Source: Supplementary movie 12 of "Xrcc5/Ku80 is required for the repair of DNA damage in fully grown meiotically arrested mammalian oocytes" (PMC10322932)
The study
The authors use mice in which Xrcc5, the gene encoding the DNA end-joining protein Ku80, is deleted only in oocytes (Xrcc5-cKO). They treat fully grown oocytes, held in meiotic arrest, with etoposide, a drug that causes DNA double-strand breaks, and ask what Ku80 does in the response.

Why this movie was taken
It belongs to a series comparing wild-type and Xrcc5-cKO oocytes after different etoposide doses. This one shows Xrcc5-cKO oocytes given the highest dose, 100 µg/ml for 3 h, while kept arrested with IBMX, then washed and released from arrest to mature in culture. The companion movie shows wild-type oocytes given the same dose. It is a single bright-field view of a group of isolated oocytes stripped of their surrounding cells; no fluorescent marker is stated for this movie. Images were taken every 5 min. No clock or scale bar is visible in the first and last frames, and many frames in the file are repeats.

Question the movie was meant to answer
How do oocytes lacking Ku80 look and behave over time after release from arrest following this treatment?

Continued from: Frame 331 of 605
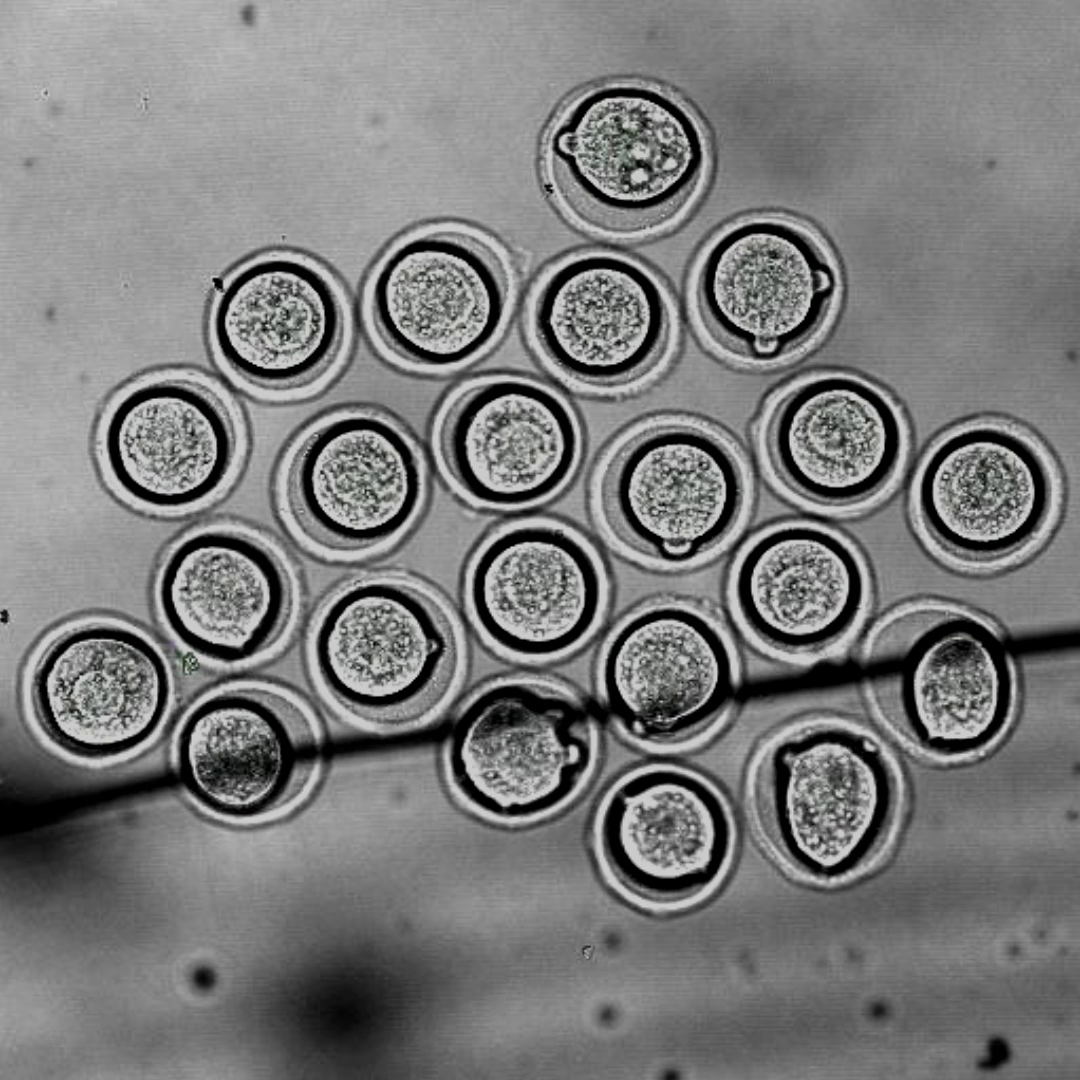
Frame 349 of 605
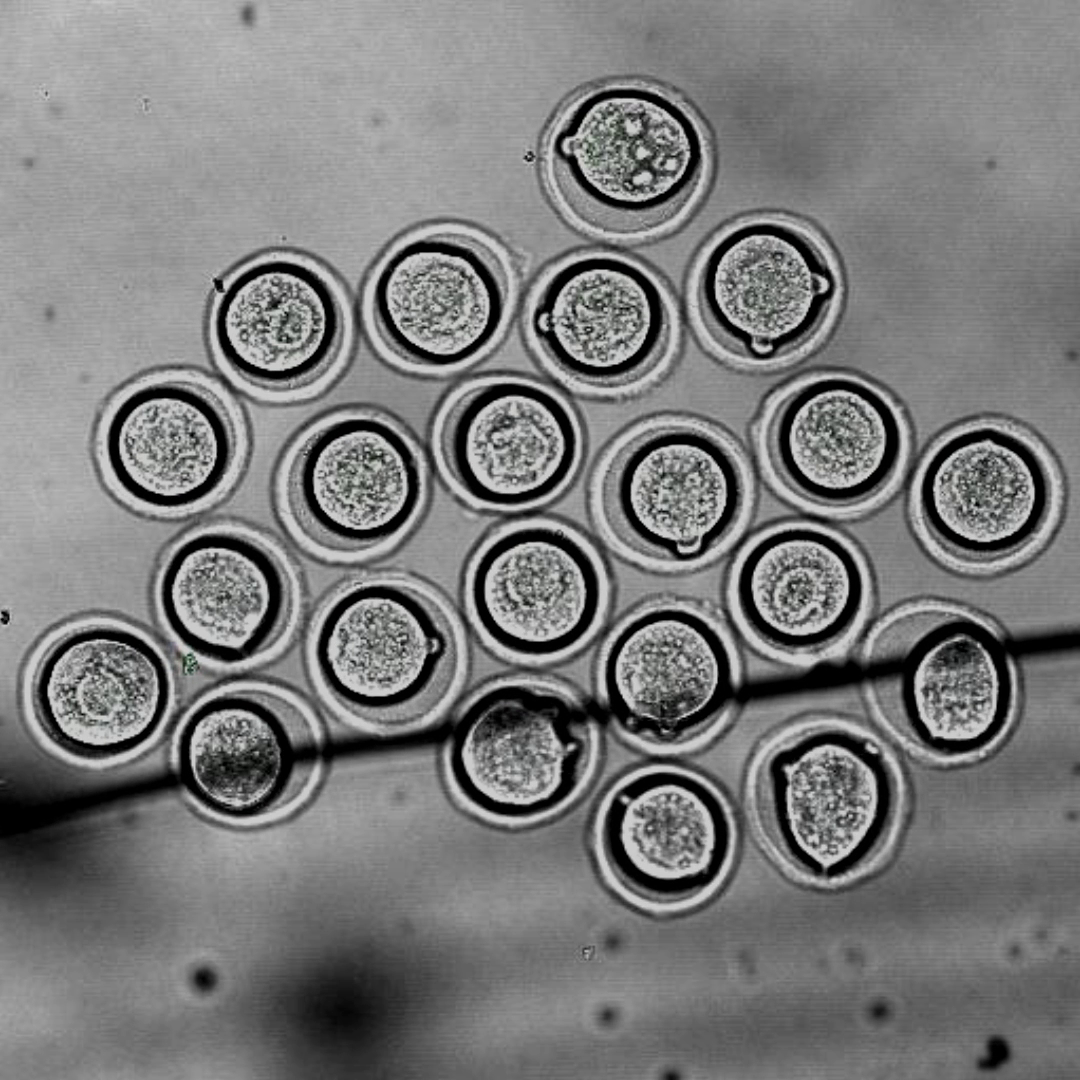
Budding has become a balance of growth and retraction rather than a steady recovery. One previously smooth oocyte in the upper row pushes out a new bud, starting as a slight point and rounding up by the middle of the interval. Another oocyte's small nub swells again, while the large bleb on the heavily blebbed cell at the medium's edge shrinks to a spike. Local weakening of cortical actin, followed by actomyosin repair, would explain this turnover. It tempers my earlier emphasis on recovery, although these cells are probably still alive.

The uppermost oocyte keeps four or five clear vacuoles with no clear change in number, so its internal stress is neither plainly worsening nor resolving. In one oocyte in the right half of the group, the granules form clearer rings around the centre, and a fainter arc appears in a mid-group oocyte. Untreated oocytes in this series show similar central rings before they extrude a polar body, so organelles are probably gathering around a central spindle as in normal meiosis I, though focus could contribute and no spindle is visible.

No bud reaches normal polar-body size, so completed meiosis I remains unsupported.

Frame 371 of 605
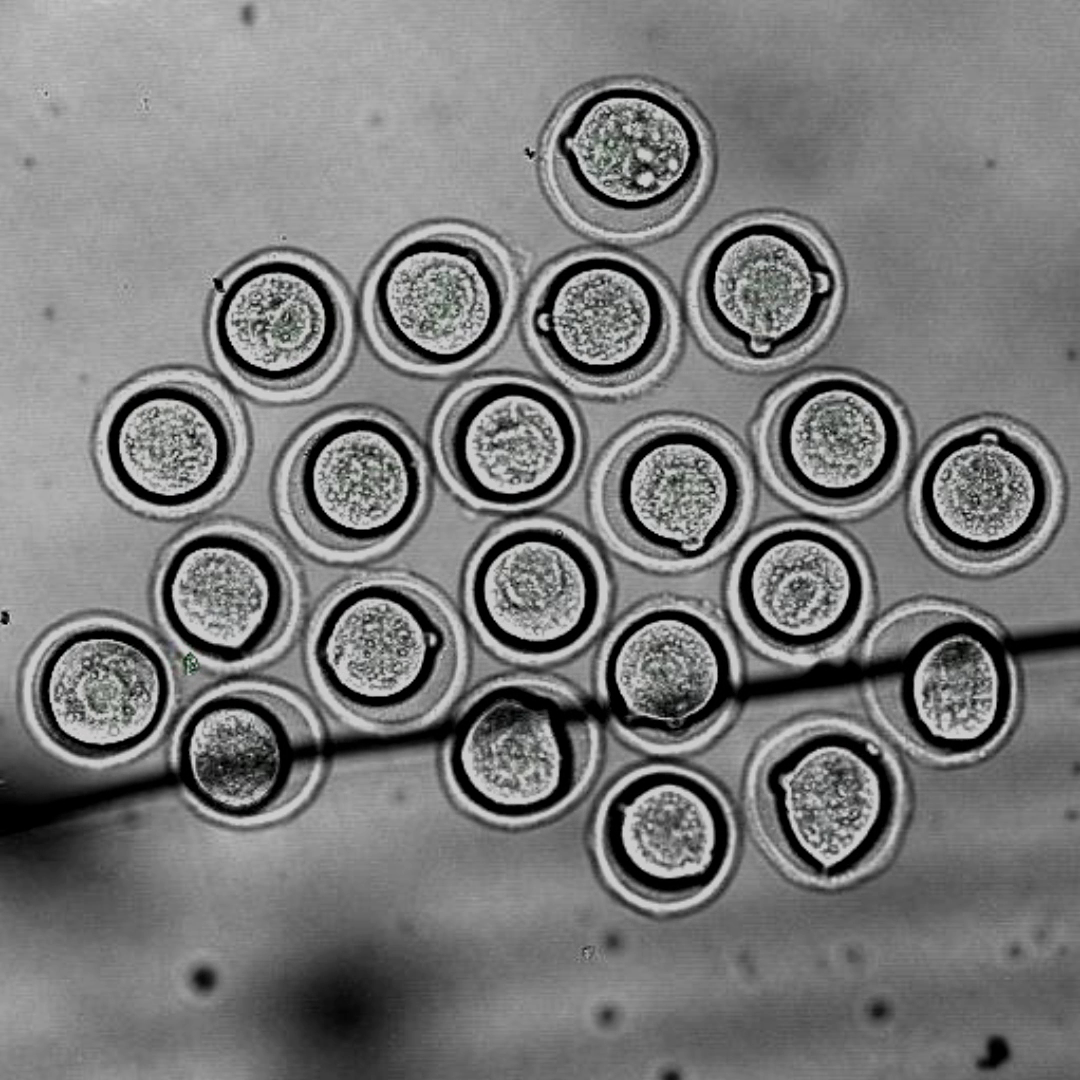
Bud turnover continues, with repair and new weakening side by side in different oocytes. The heavily blebbed cell at the medium's edge makes the clearest recovery: its spikes shrink over the first half of the interval, leaving that flank nearly smooth. Its cortex has probably rebuilt actin under the membrane and contracted with myosin. The far-right oocyte goes the other way, its slight apical point growing into a small rounded bud, while the double-budded cell keeps both buds. Persistent buds may be stabilised or pinched off, which bright-field cannot tell.

The uppermost oocyte still holds about four clear vacuoles, which shift position and sharpness without a convincing loss.

The ringed granules in the oocyte in the right half persist, favouring real organelle organisation around the centre, possibly a spindle that has not reached the cortex. No normal-sized polar body appears, but that is expected of any oocyte still in prometaphase or metaphase I and does not yet show arrest.

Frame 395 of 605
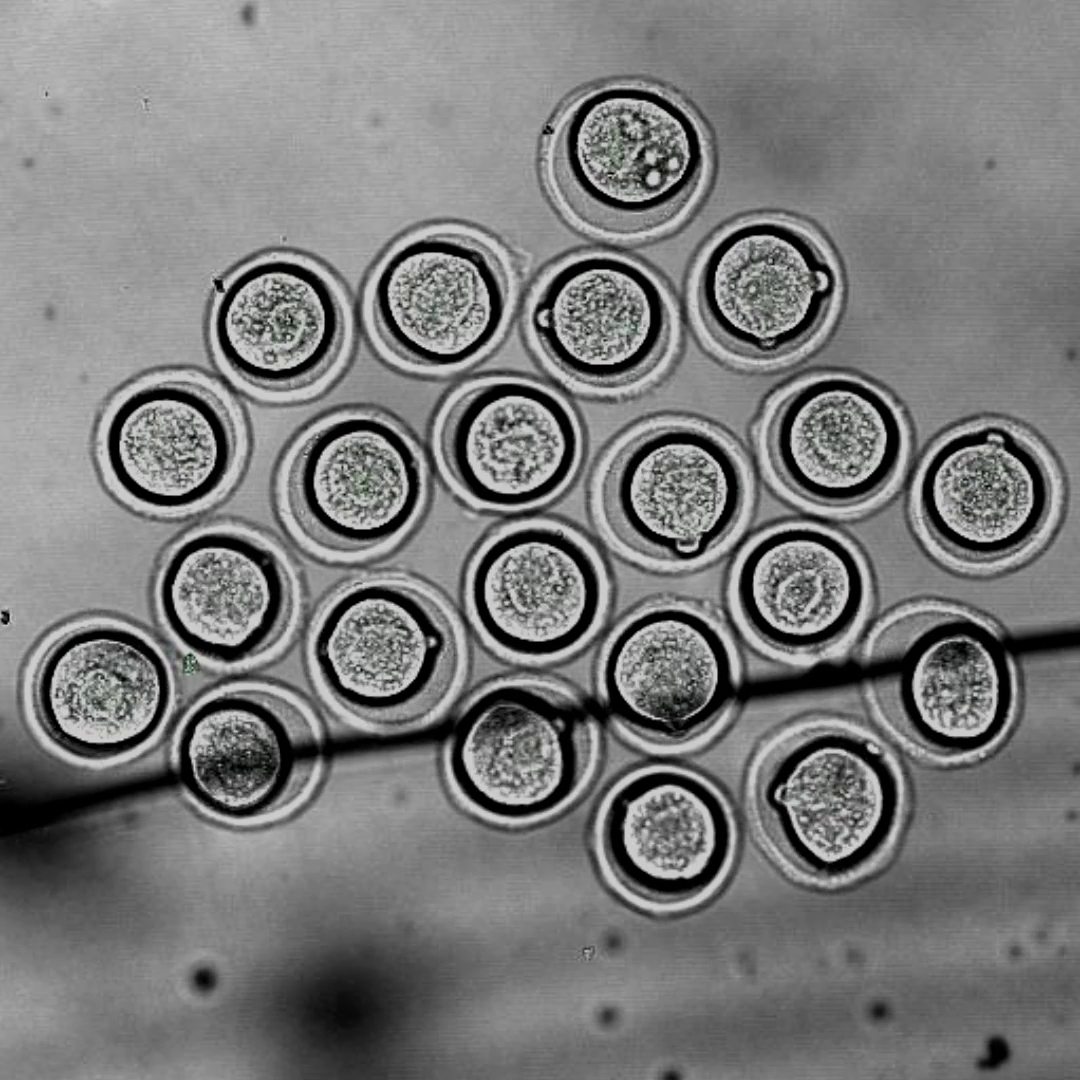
Cortical repair is outpacing new budding in most of the damaged oocytes, so their actomyosin cortex still responds. The teardrop-shaped oocyte keeps its lower point through most of the interval, then rounds it off near the end, while a bump on its shoulder becomes a distinct small bud. The uppermost oocyte loses its side spike around mid-interval. The double-budded cell shortens its lower bud abruptly early on and leaves only a low nub by the end, so that bud was probably still continuous with the cell rather than pinched off. A bud on an oocyte in the middle of the group instead becomes more distinct, showing that local weakening continues.

The uppermost cell still holds a cluster of three or four clear vacuoles, with no clear recovery.

The ringed granules in the right-half oocyte remain as an oval around its centre, consistent with a spindle still held away from the cortex. No normal-sized polar body appears. Retractable buds argue further against completed meiosis I.

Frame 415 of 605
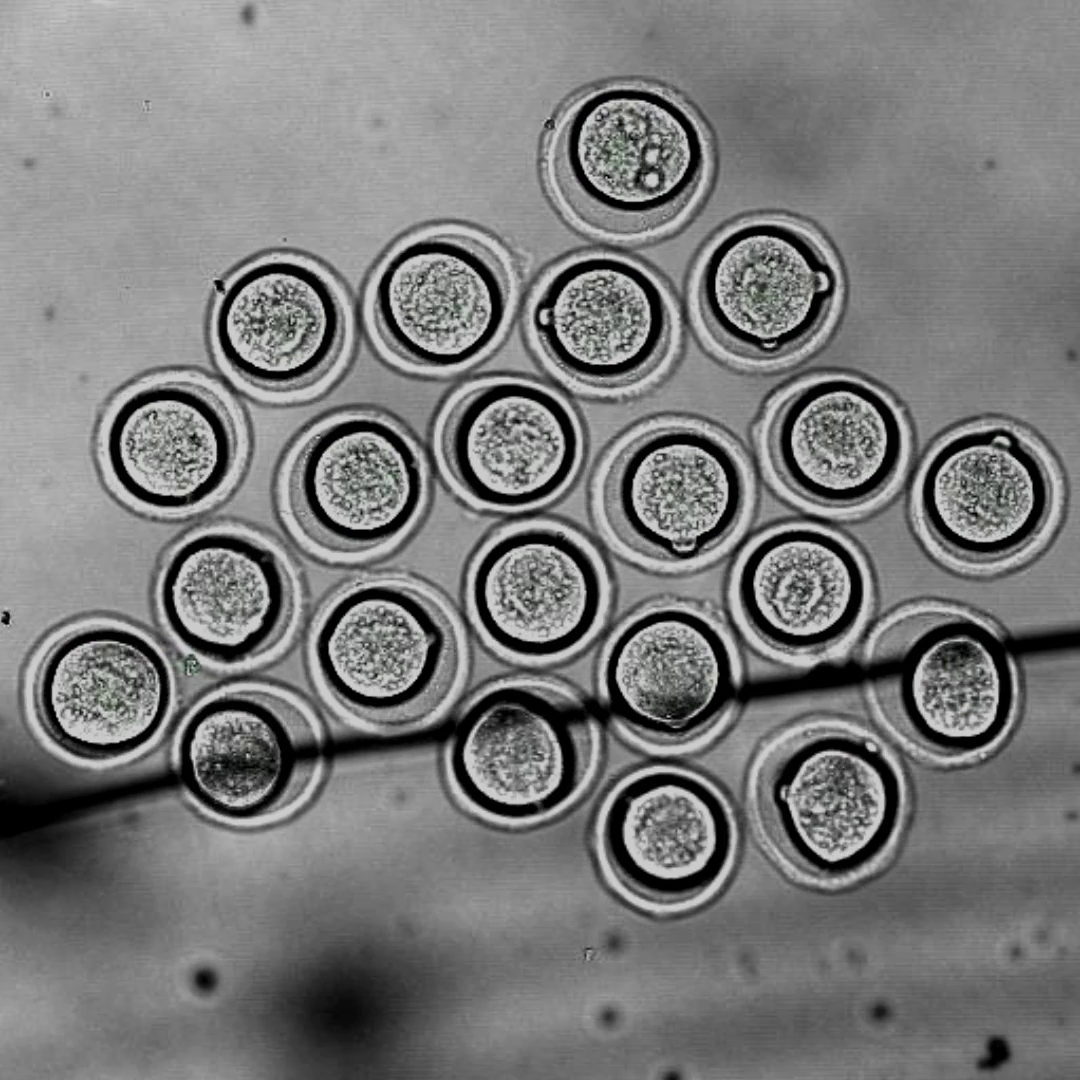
The oocytes remain in the same unresolved state: their cortex keeps repairing itself while no division is completed. The teardrop-shaped cell becomes rounder, mostly at the end of the interval, while its side bud shrinks but stays attached. The heavily blebbed oocyte at the medium's edge loses its remaining nub around mid-interval, and another cell's small bud shrinks to a point. Actomyosin is probably still pulling membrane back in, which implies that these cells have energy to spend. Repair is not complete, though: the double-budded cell's lower bud persists as a low nub and stands out slightly more clearly, as expected of a locally weak cortex rather than a pinched-off polar body.

The uppermost oocyte shows two clear vacuoles rather than three or four, but fusion or focus could explain this.

In the right-half oocyte, the oval of granules becomes a rounder ring, still central. A spindle turning or drifting out of the focal plane could do this; nothing suggests it has reached the cortex. The oocytes are still in meiosis I, but whether they are arrested is not yet decidable. Untreated oocytes in this series extrude their first polar bodies only about 10 h into imaging, and this is just the forty-second image.

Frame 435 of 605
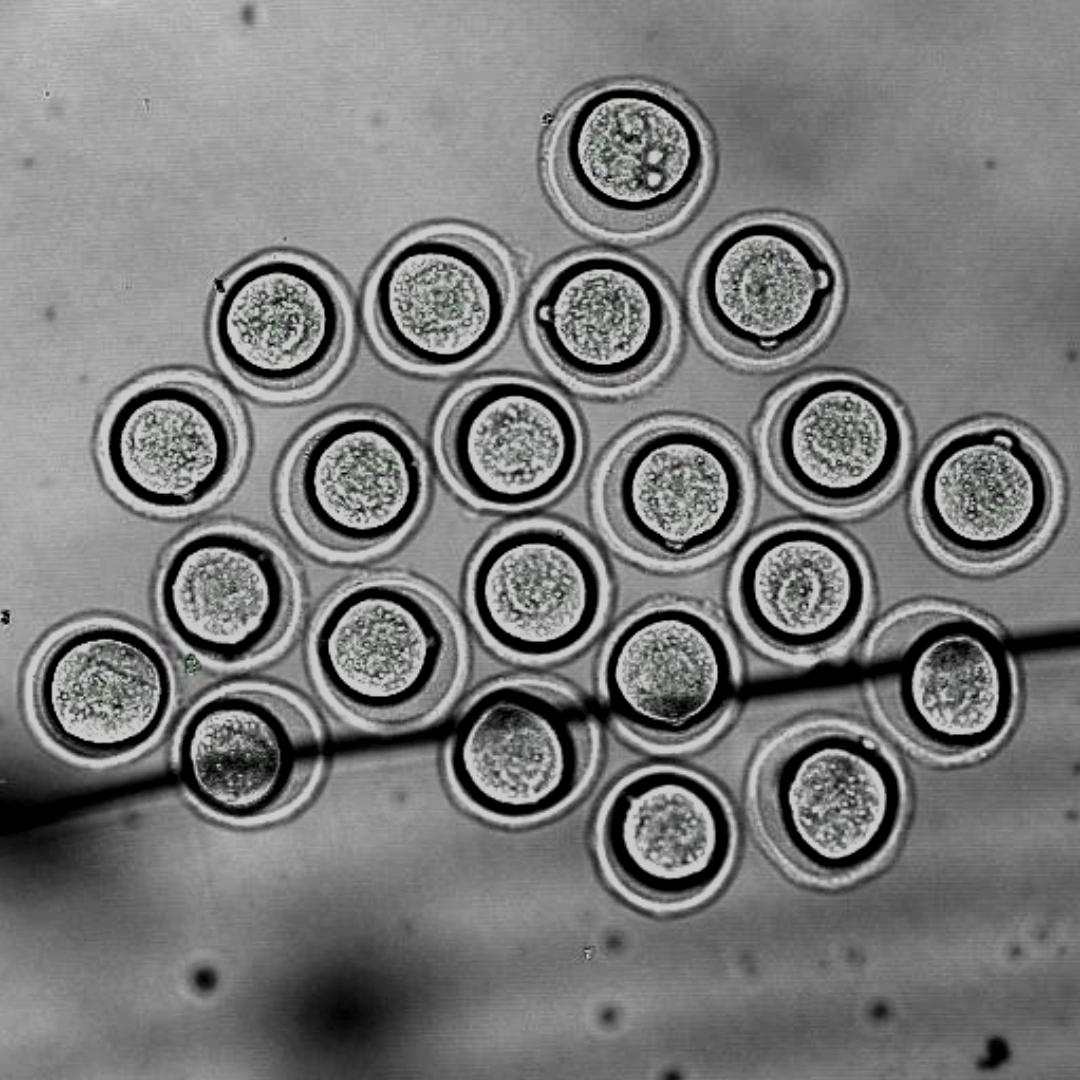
The cortex is still cycling between repair and local weakening, and no oocyte completes a division. The teardrop-shaped oocyte loses its side bud in one step around mid-interval and then holds a smoother outline, as expected if actin re-forms beneath the protrusion and myosin pulls it in. Repeated frames prevent me from judging how fast it went. A mid-group oocyte's basal bud also shrinks, while the lowest oocyte gains a slight point and one at the left margin a small bump, so new weak spots keep forming.

In the right-half oocyte, the central ring of granules lengthens again around a clear slit. This return to an oval fits a central spindle turning, or a focus shift, better than steady migration to the cortex. The uppermost oocyte keeps its two vacuoles. Without a normal-sized polar body the oocytes are still in meiosis I, either arrested or not yet due to divide.

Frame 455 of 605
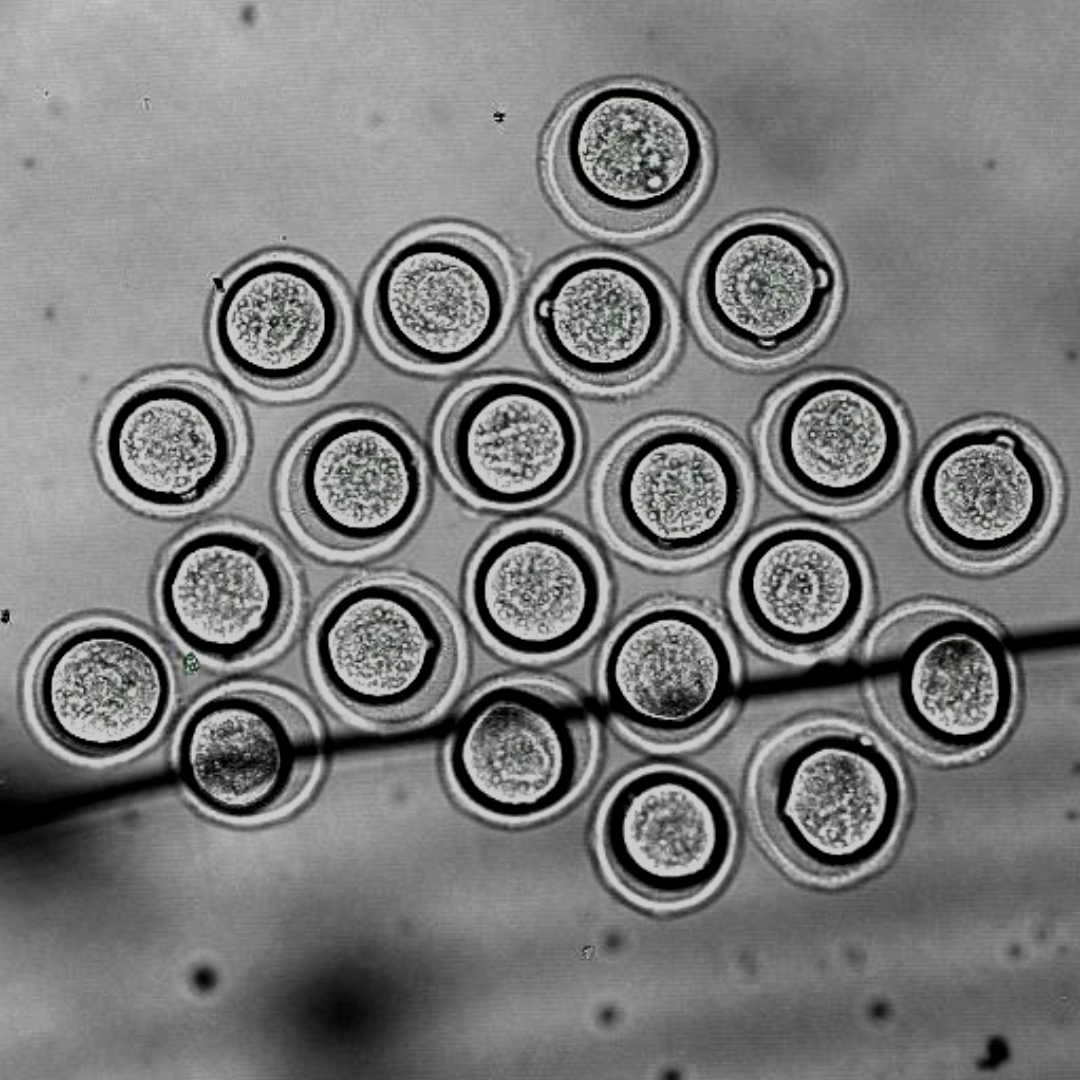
The oocytes continue to repair some weak patches of cortex while others give way, still without completing a division. The mid-group oocyte draws in its basal bud over the first half of the interval, leaving a nearly smooth edge, and the cell below it at the medium's edge likewise loses a slight basal point. The lowest oocyte's recent point also fades. In contrast, the teardrop-shaped oocyte pushes out a new point on its flank early on and keeps it, so its smoother outline was only temporary. Actin loss or uneven myosin tension probably opens these weak spots. The double-budded oocyte keeps both buds and the left-margin oocyte keeps its new bump, so repair remains incomplete.

In the right-half oocyte, the long central slit gives way to a more compact ring of granules, again without shifting toward the cortex. A turning spindle or a focus change remains possible. The uppermost oocyte now shows only one distinct vacuole, through fusion, shrinkage or defocus. No normal-sized polar body appears, so the oocytes stay in meiosis I, though the elapsed time is too uncertain to call this overdue.

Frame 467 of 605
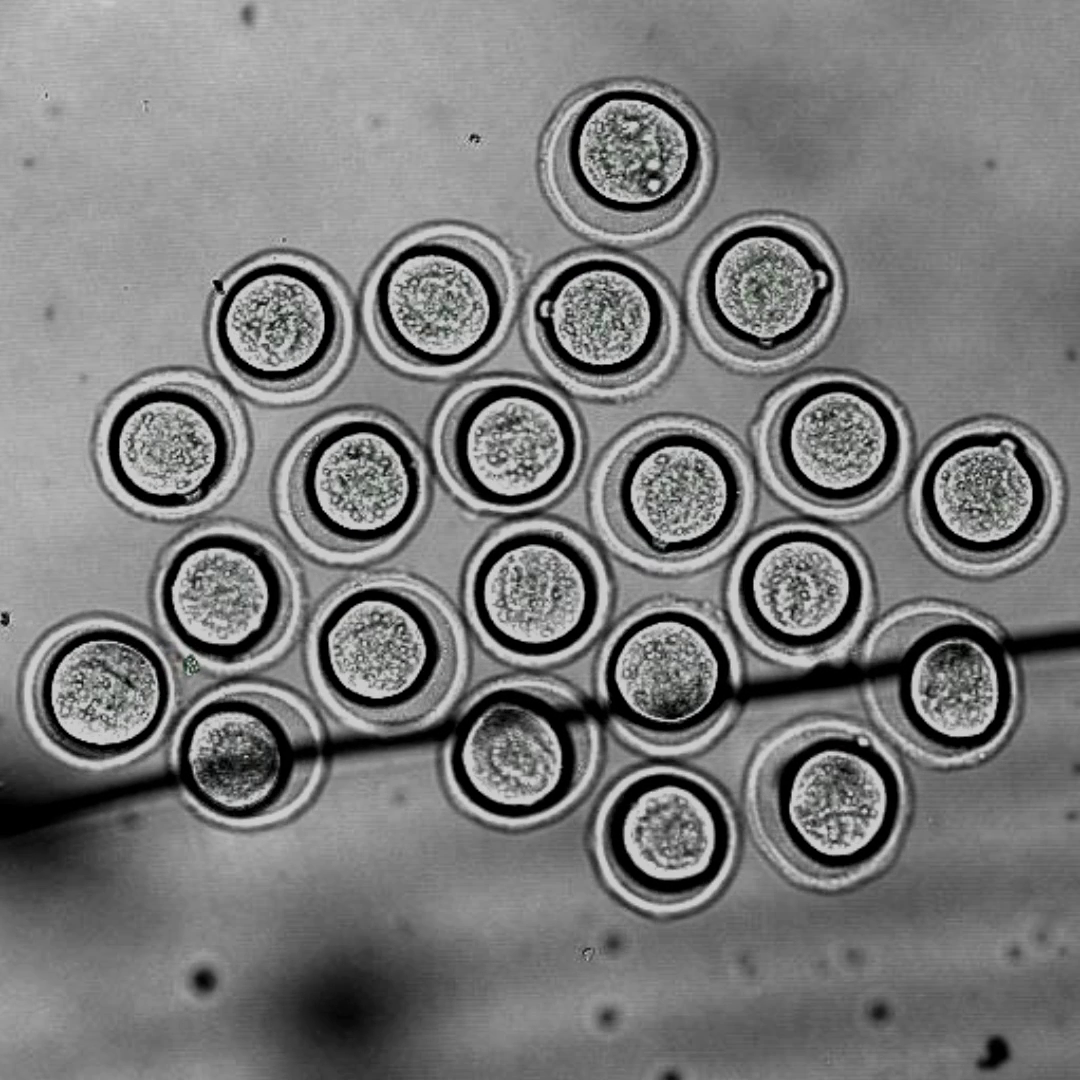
The oocytes continue to round up weak patches of cortex without completing a division. The teardrop-shaped oocyte loses its flank point early in the interval and ends with a smoother outline, so that point was another short-lived protrusion. An oocyte in the left half of the group keeps its side point until the last step, then draws it in. Myosin contraction over newly formed actin probably accounts for both. The mid-group oocyte instead shows its basal point again at the end, in about the same place as before, which suggests a lasting local weakness in its cortex. The double-budded oocyte keeps both buds.

In the right-half oocyte, the central ring stays clear for most of the interval, then becomes less distinct at the end. Granules may have moved inward, or the ring left focus; neither establishes anaphase. The uppermost oocyte again shows at least two vacuoles, so the single one seen earlier did not mean lasting fusion or loss. No normal-sized polar body forms, which leaves the oocytes in meiosis I, either arrested or still short of anaphase.

